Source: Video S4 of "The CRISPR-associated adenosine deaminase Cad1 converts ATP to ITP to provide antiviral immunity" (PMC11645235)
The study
The authors put a type III-A CRISPR locus carrying cad1 on a plasmid in Staphylococcus aureus RN4220 and test how cells respond to phage. Cas10, in the same locus, has a separate DNA-cutting activity.

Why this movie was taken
Live cells in a CellASIC ONIX microfluidic plate are exposed to phage ΦNM1γ6-GFP. The CRISPR spacer (spc43) targets gp43, a transcript made late in the phage cycle. In Video S4 both Cad1 and Cas10 nuclease are functional; in Video S5 the nuclease is mutated. Grey is phase contrast; green is GFP expressed from the phage early in its lytic cycle, marking infected cells. Single panel. The printed text names the medium flowing (BHI is plain broth). Methods: BHI for 1 h, phage for 15 min, then BHI again; one image every 2 min for 17 h. This file has 481 frames, and no clock is visible in the frames supplied. Scale bar 5 µm.

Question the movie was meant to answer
What happens over time to individual cells, green and not green, after phage is added?

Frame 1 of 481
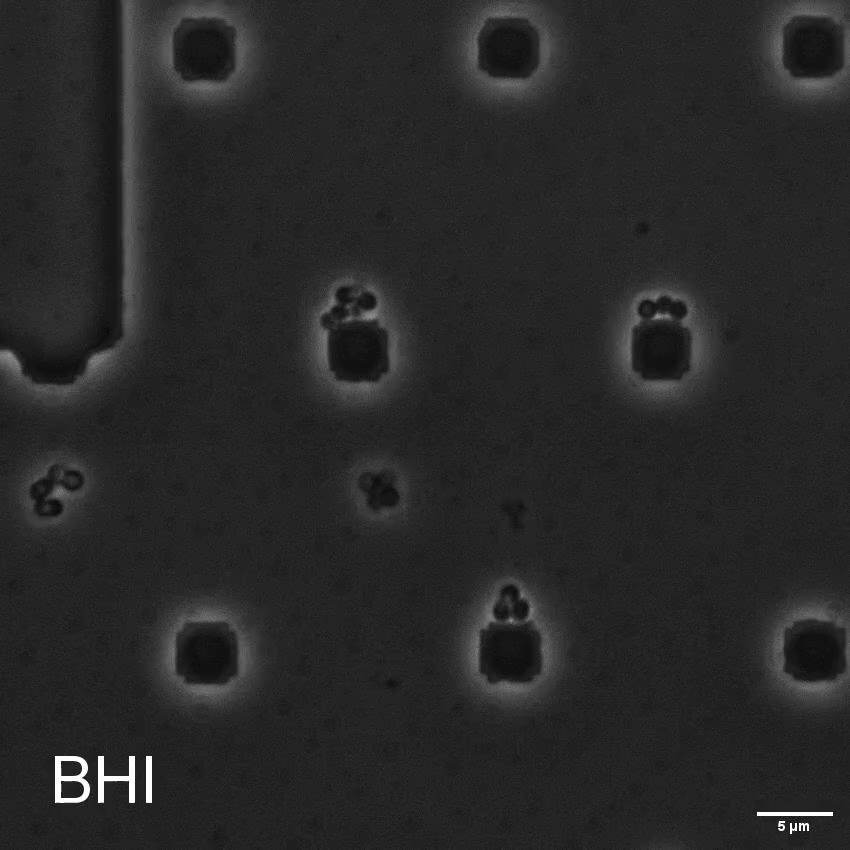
The system is *Staphylococcus aureus*, round cells about 1 µm across that divide in successive planes and stay attached as clusters, here carrying a plasmid-borne type III-A CRISPR locus. In such systems, a Cas10 complex uses its guide RNA to recognise a matching phage transcript. Cas10 can then cut DNA and make cyclic oligoadenylates, second messengers that activate Cad1. The published work shows that activated Cad1 deaminates ATP to ITP, linking detection of infection to growth arrest of the host. Whether Cas10's nuclease also works here depends on which video this is, and this frame cannot tell.

Because spc43 recognises a late transcript, an infected cell should make early phage proteins, including GFP, before CRISPR responds. The experiment therefore asks whether GFP-marked cells lyse, arrest or recover, and whether uninfected neighbours keep growing.

For now, the bacteria are in plain BHI and show no GFP, as expected before phage arrives. Five small groups of about three to six cells sit against the trap pillars or on the open floor between them. The cells are phase-dark and apparently intact, and some are paired, probably dividing or just divided. One frame cannot show growth, so the coming broth period provides the baseline, with ample empty space for clusters to expand.

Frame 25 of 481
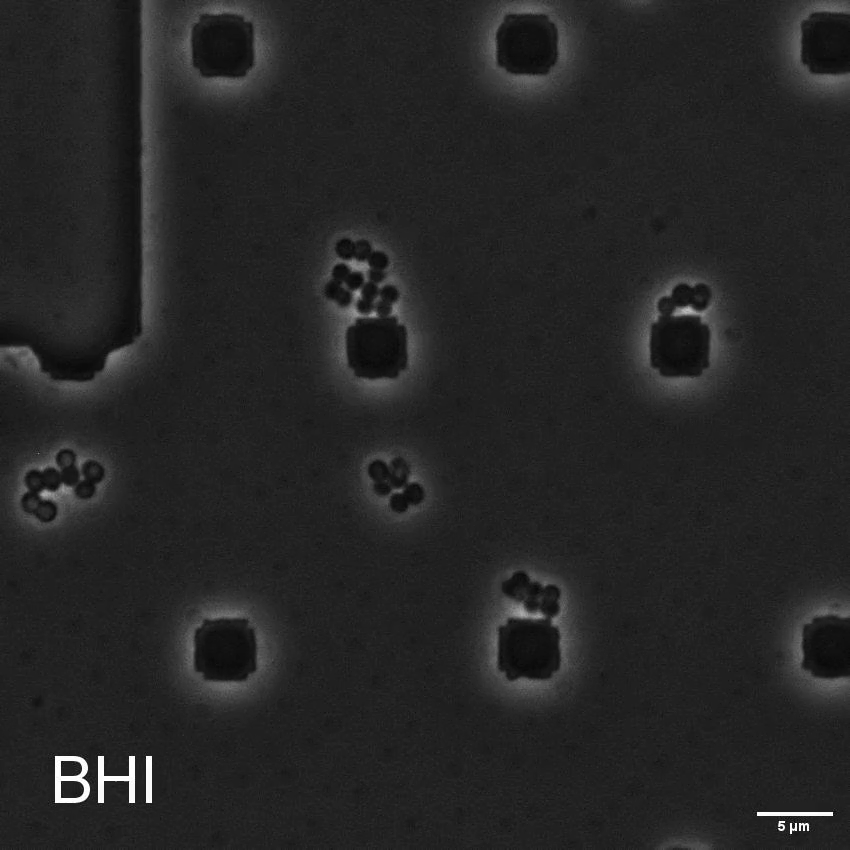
The bacteria are growing and dividing in plain broth, which sets the pre-infection baseline. At one image every 2 min this interval is about 48 min. The largest pillar-held cluster roughly doubles, from about six or seven visible cells to about thirteen, and the open-floor cluster near the channel wall goes from about five to eight. Overlapping cells make these counts approximate. Little is added in the first quarter or so and more afterwards, which may reflect a short lag after loading.

Daughters stay attached and spread into irregular clusters, consistent with *S. aureus* dividing in successive planes and separating incompletely. The right-hand pillar group is a less reliable measure of division, because a small clump drifts past upstream of it late on, and by the end the group has rearranged, so cells may have been exchanged with the flow.

No cell shows GFP or lyses. Carrying the CRISPR plasmid therefore does not stop growth without phage, as expected if Cad1 stays inactive until a target transcript is sensed.

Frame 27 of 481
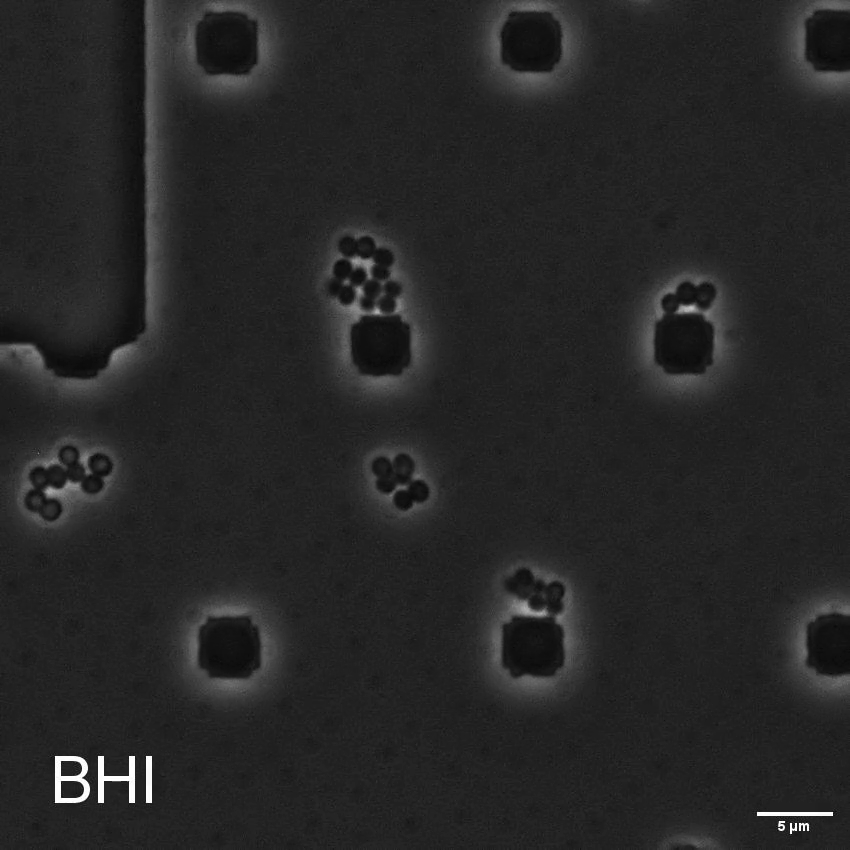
The bacteria are still in their pre-phage growth phase, and they change little over these two frames (about 4 min at one image every 2 min). Each cluster keeps essentially the same cells in the same arrangement, with no clear new division, loss of cells, lysis or GFP. The whole field shifts together, so this is not cell movement.

That stability fits the growth rate already seen. With the largest cluster taking roughly 48 min to double, only about one of its dozen cells would be expected to divide in 4 min. The cells are probably still enlarging and building division walls, but the gain per cell is too small to see here. A pause this short is therefore not evidence of Cad1-driven arrest, and the medium is still plain BHI.

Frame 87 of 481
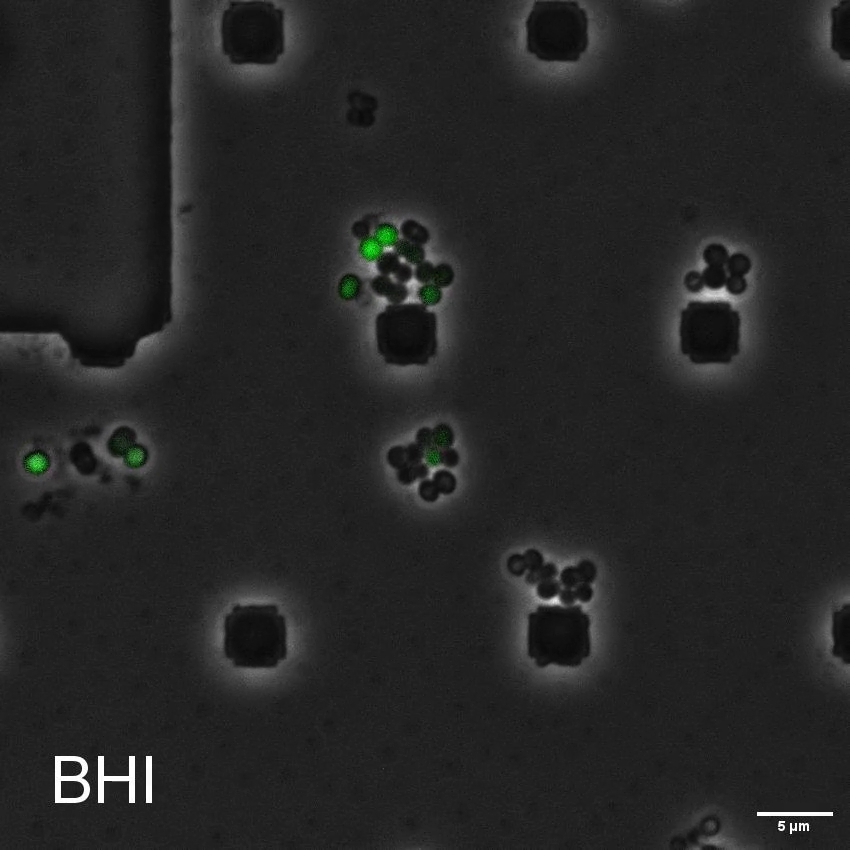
Phage has been added for about 16 min and washed out, and infection has split the population. The cells keep dividing while phage flows in, the wall-side cluster going from eight to about sixteen. GFP then appears about 22 min after phage arrived, in much of that cluster and one flank of the large pillar cluster, so these cells are making early phage proteins. Most GFP-positive wall-side cells lyse roughly 30-50 min after their GFP appears, leaving pale rings or dark crescents. Four GFP-positive cells also break away from the large cluster's flank; they lose GFP one by one over about 20 min and remain as small dark bodies. Immunity therefore does not save every infected cell; some probably reach phage lysis before CRISPR stops them.

A few GFP-positive cells, such as the bright pair in the pillar cluster, stay intact without obvious division, making them candidates for Cad1 arrest, though delayed lysis is possible. Later, weak GFP appears in two or three cells of the central open-floor cluster, perhaps infected by phage released nearby. The groups that stay GFP-free stop adding cells at almost the same time, within about 40 min of phage arriving; the reason is unclear.

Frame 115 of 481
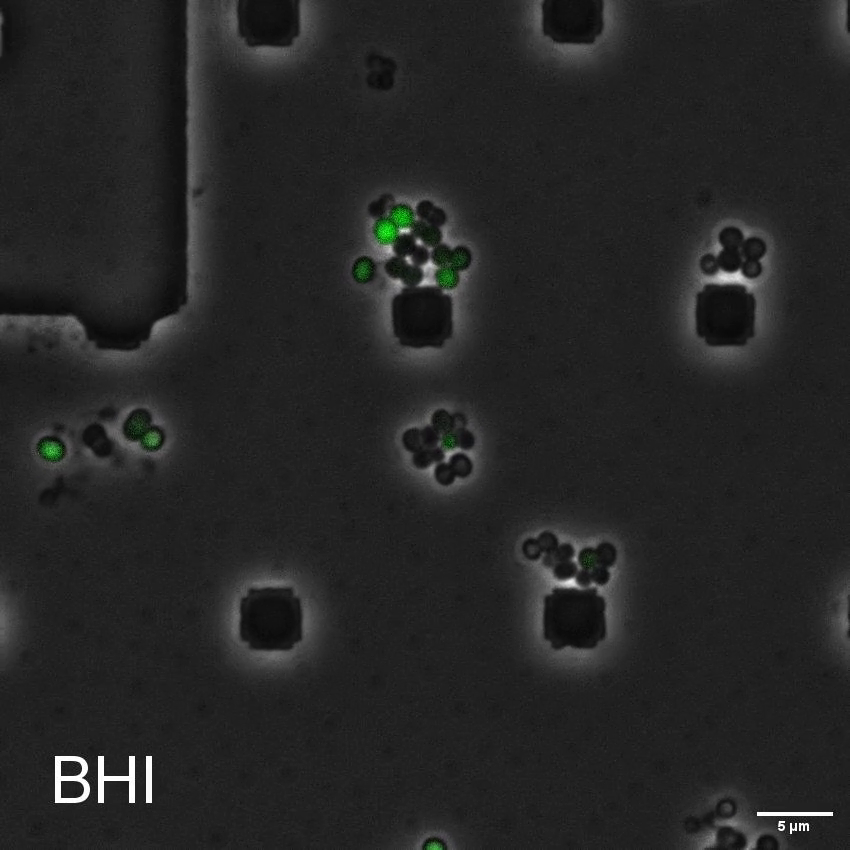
Growth remains stopped across the population while infection continues in a few cells. Over about 56 min, longer than the roughly 48-min baseline doubling, no cluster clearly adds cells, and even the GFP-negative right-hand pillar group stays at about five. Their stasis is unexplained: they may be infected below GFP detection, or the chamber may have become less favourable.

The bright pair in the large pillar cluster and the GFP-positive wall-side survivors neither divide nor lyse, outlasting the 30-50 min in which most earlier cells burst. This fits Cad1 arrest, probably through ATP depletion and ITP production, but neither is measured here, and an unusually slow phage cycle would look the same.

Protection remains incomplete. One cell in the central open-floor cluster brightens for about 40 min, then abruptly loses GFP and turns pale, consistent with lysis, while its GFP-positive neighbour stays intact. Before midway, a cell in the lower pillar group starts expressing GFP, probably a later infection by released phage.

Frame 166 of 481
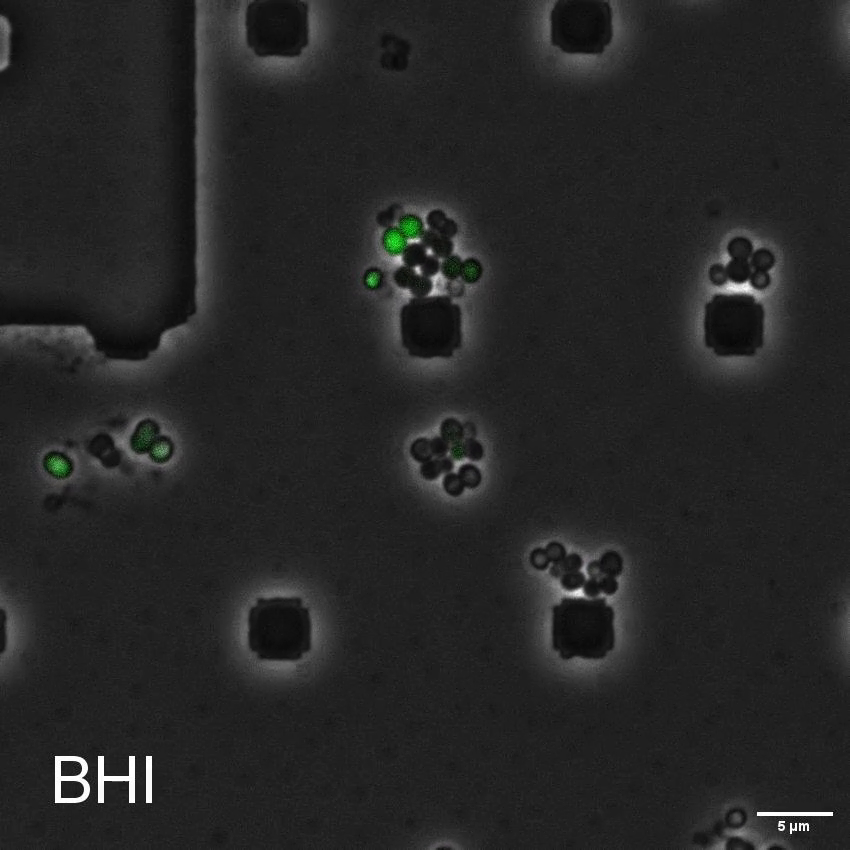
Infection is now mostly a standoff: most GFP-positive cells persist, two more lyse, and nothing grows. Over about 102 min, roughly two baseline doublings, no cluster adds cells. The GFP-negative cells stall too, so growth arrest cannot be assigned simply to Cad1 in visibly infected cells.

The GFP-positive cell beside the large cluster's pillar abruptly loses its signal 12-16 min into the interval and leaves a pale ghost. The newly infected cell in the lower pillar group brightens, then does the same about an hour into the interval, roughly 95 min after its GFP appeared. That late lysis shows that outlasting the 30-50 min of the earlier bursts does not prove arrest.

The bright pair and wall-side survivors still hold GFP, so their envelopes probably remain closed, but viability is untested. The detached cell beside the large cluster abruptly becomes smaller and more intensely GFP-positive, perhaps by losing water after envelope damage. No clear new infection follows the lyses; flow may remove released phage, or stalled neighbours may not support GFP expression.

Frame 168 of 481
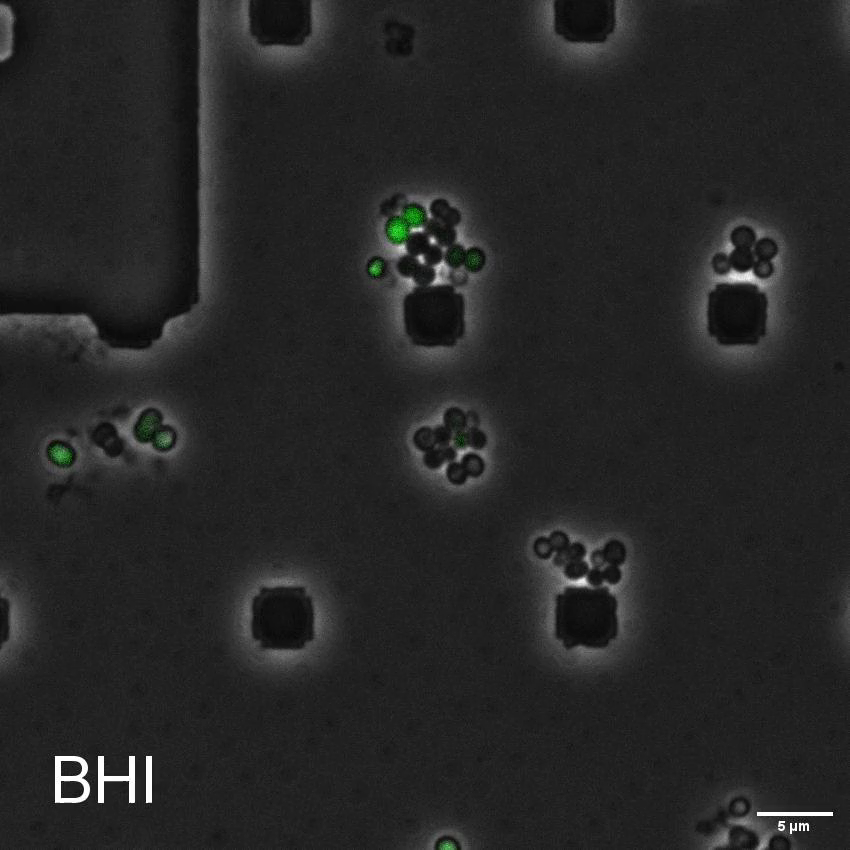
The standoff holds: over about 4 min no cell clearly divides, lyses or begins to express GFP. The bright pair and the dimmer GFP-positive pair in the large pillar cluster, the wall-side survivors, and the weakly positive cells in the central open-floor cluster all keep their signal. Their envelopes are therefore probably still closed enough to hold GFP. Because GFP can be long-lived, however, its persistence does not show that phage genes are still being expressed or that the cells are metabolically active.

The small detached cell also stays compact and GFP-positive, so its earlier contraction has neither reversed nor ended in lysis. The GFP-negative groups keep the same cells, but 4 min is too short to add to the evidence for growth arrest. A GFP-positive cell at the lower edge is only brought into view by a shift of the field, so it is not evidence of a new infection.

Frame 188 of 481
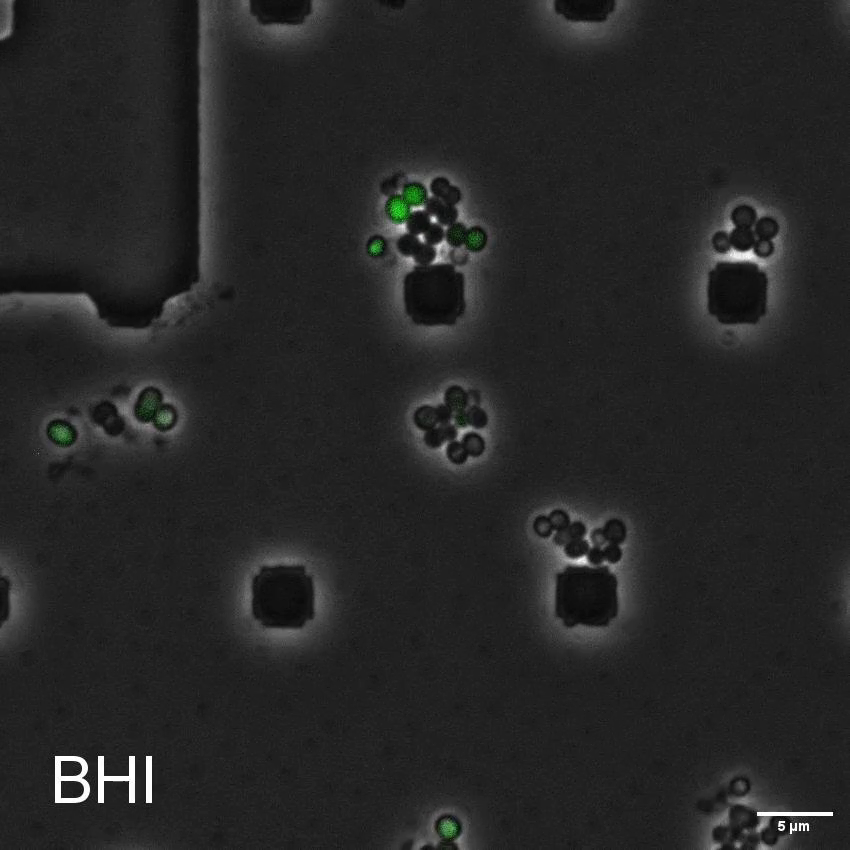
The infected population stays arrested: over about 40 min, most of a baseline doubling, no cell clearly divides, lyses or newly expresses GFP. Since frame 87 the clusters have gone about 200 min, roughly four baseline doublings, with almost no net growth. The GFP-negative cells in the right-hand and lower pillar groups are still stalled as well, so a chamber-wide cause or infection below GFP detection remains possible alongside Cad1.

The bright pair, the dimmer pair in the same cluster and the wall-side survivors keep their GFP. Division would dilute a stable reporter between daughters, so its retention in undivided cells fits arrest, though it cannot separate dormant cells from dead ones with closed envelopes. The compact detached cell also persists unchanged.

If Cas10's nuclease is active here, clearance of phage DNA could eventually let some infected cells resume division. None has visibly done so yet, which does not show that the nuclease is absent.

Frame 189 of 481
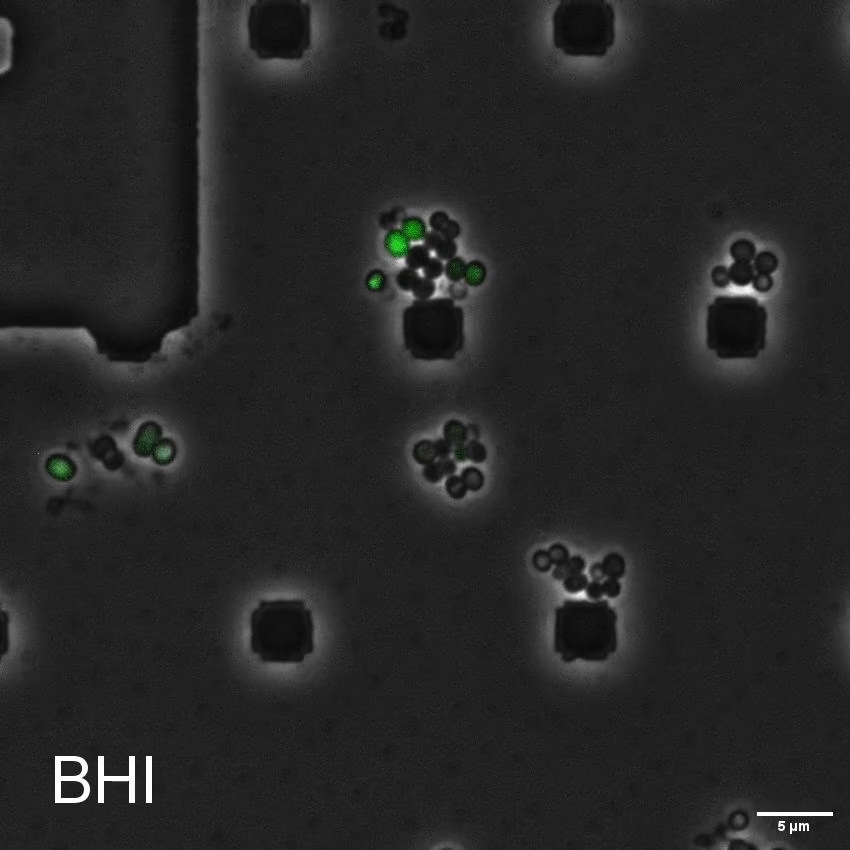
The arrested state is unchanged over this single step, about 2 min at one image every 2 min: no cell divides, lyses or newly expresses GFP. The bright pair and dimmer pair in the large pillar cluster, the wall-side survivors, the compact detached cell and the faintly positive cells of the central cluster all keep their signal. The GFP-negative groups keep the same members and arrangement.

The whole field jumps together, so the GFP-positive cell at the lower edge has mostly moved out of view rather than lysed, and the clump now visible at the top is not new growth.

Two minutes is only about a twenty-fourth of the baseline doubling time, so this step adds almost nothing to the case for growth arrest. It shows only that no abrupt burst occurred among the cells in view, and it cannot separate Cad1-driven dormancy from death with a closed envelope.

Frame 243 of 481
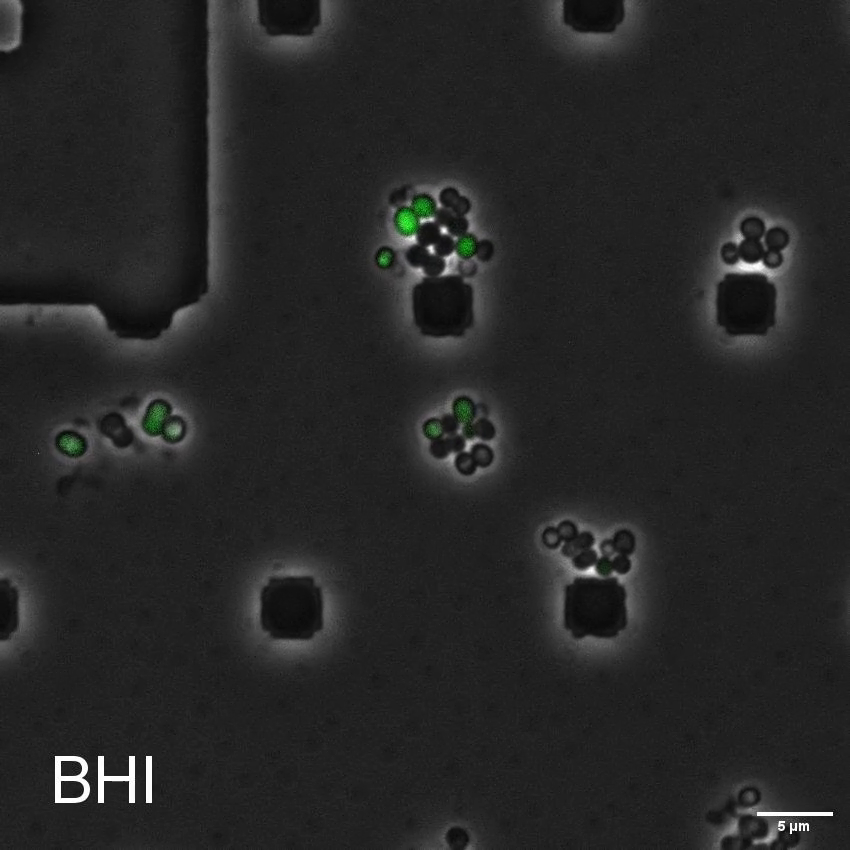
The standoff is slowly breaking down: over about 108 min some infected cells gain GFP, two lose it, and no cluster clearly grows. The dim pair in the large pillar cluster, the upper cell of the central cluster and one wall-side survivor brighten gradually. Arrested cells therefore probably still make some GFP, so Cad1, if active in them, has not shut down all synthesis.

After brightening for over an hour, the outer partner of that dim pair loses its GFP abruptly, within about 6 min, and a cell at the lower edge does so within about 4 min near the end. Both leave dark bodies rather than pale ghosts, which suggests that contents escaped through a failed envelope while the body held together. Another central-cluster cell, barely positive at first, shrinks early as its GFP intensifies, so concentration may explain part of its gain, as in the compact detached cell.

For the last 20 min or so, a lower-pillar cell weakly expresses GFP, from either residual phage or a delayed earlier infection. The GFP-negative right-hand group remains stalled, for reasons still unresolved.

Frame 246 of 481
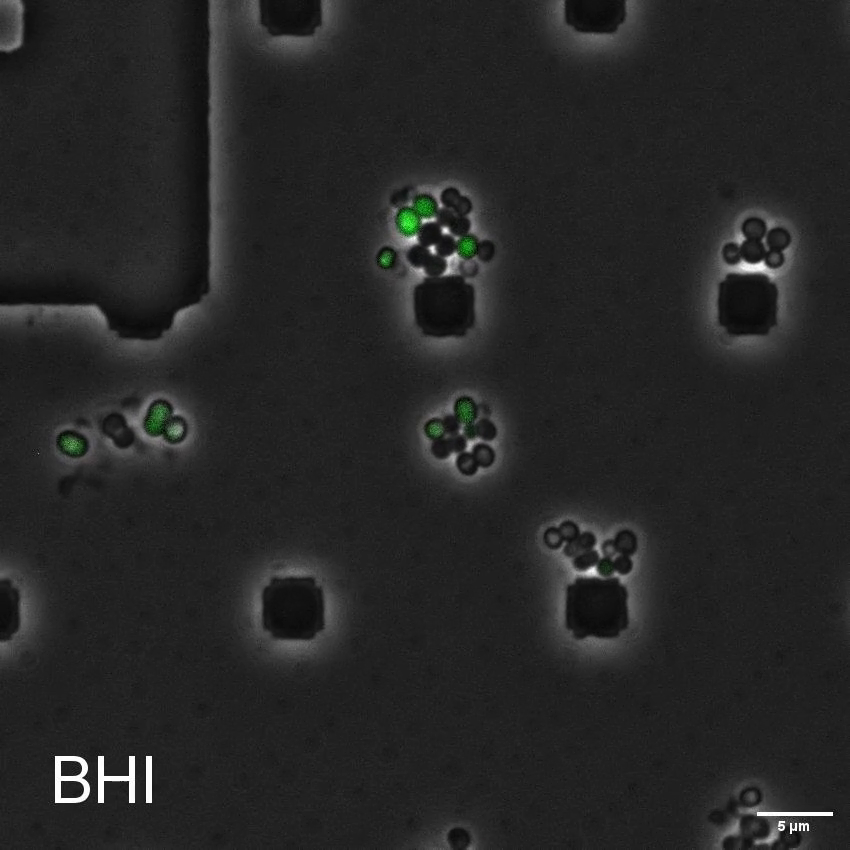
The infected cells remain in the same arrested state over about 6 min: none clearly divides, lyses or newly expresses GFP, and the GFP-negative right-hand group keeps the same five cells. The weak GFP in the lower-pillar cell persists in each image, so its late onset is a real signal rather than flicker. It has not clearly brightened, which leaves slow early phage expression or expression already held back by the host's response both possible.

One wall-side cell has a pale interior yet keeps faint GFP, unlike the earlier GFP-free ghosts. Its contents are probably altered or diluted while its envelope still retains some protein, so pallor alone does not prove complete lysis. Its elongated GFP-positive neighbour stays undivided. With a baseline doubling of about 48 min, this interval is too short to strengthen the case for Cad1 arrest or to show recovery.

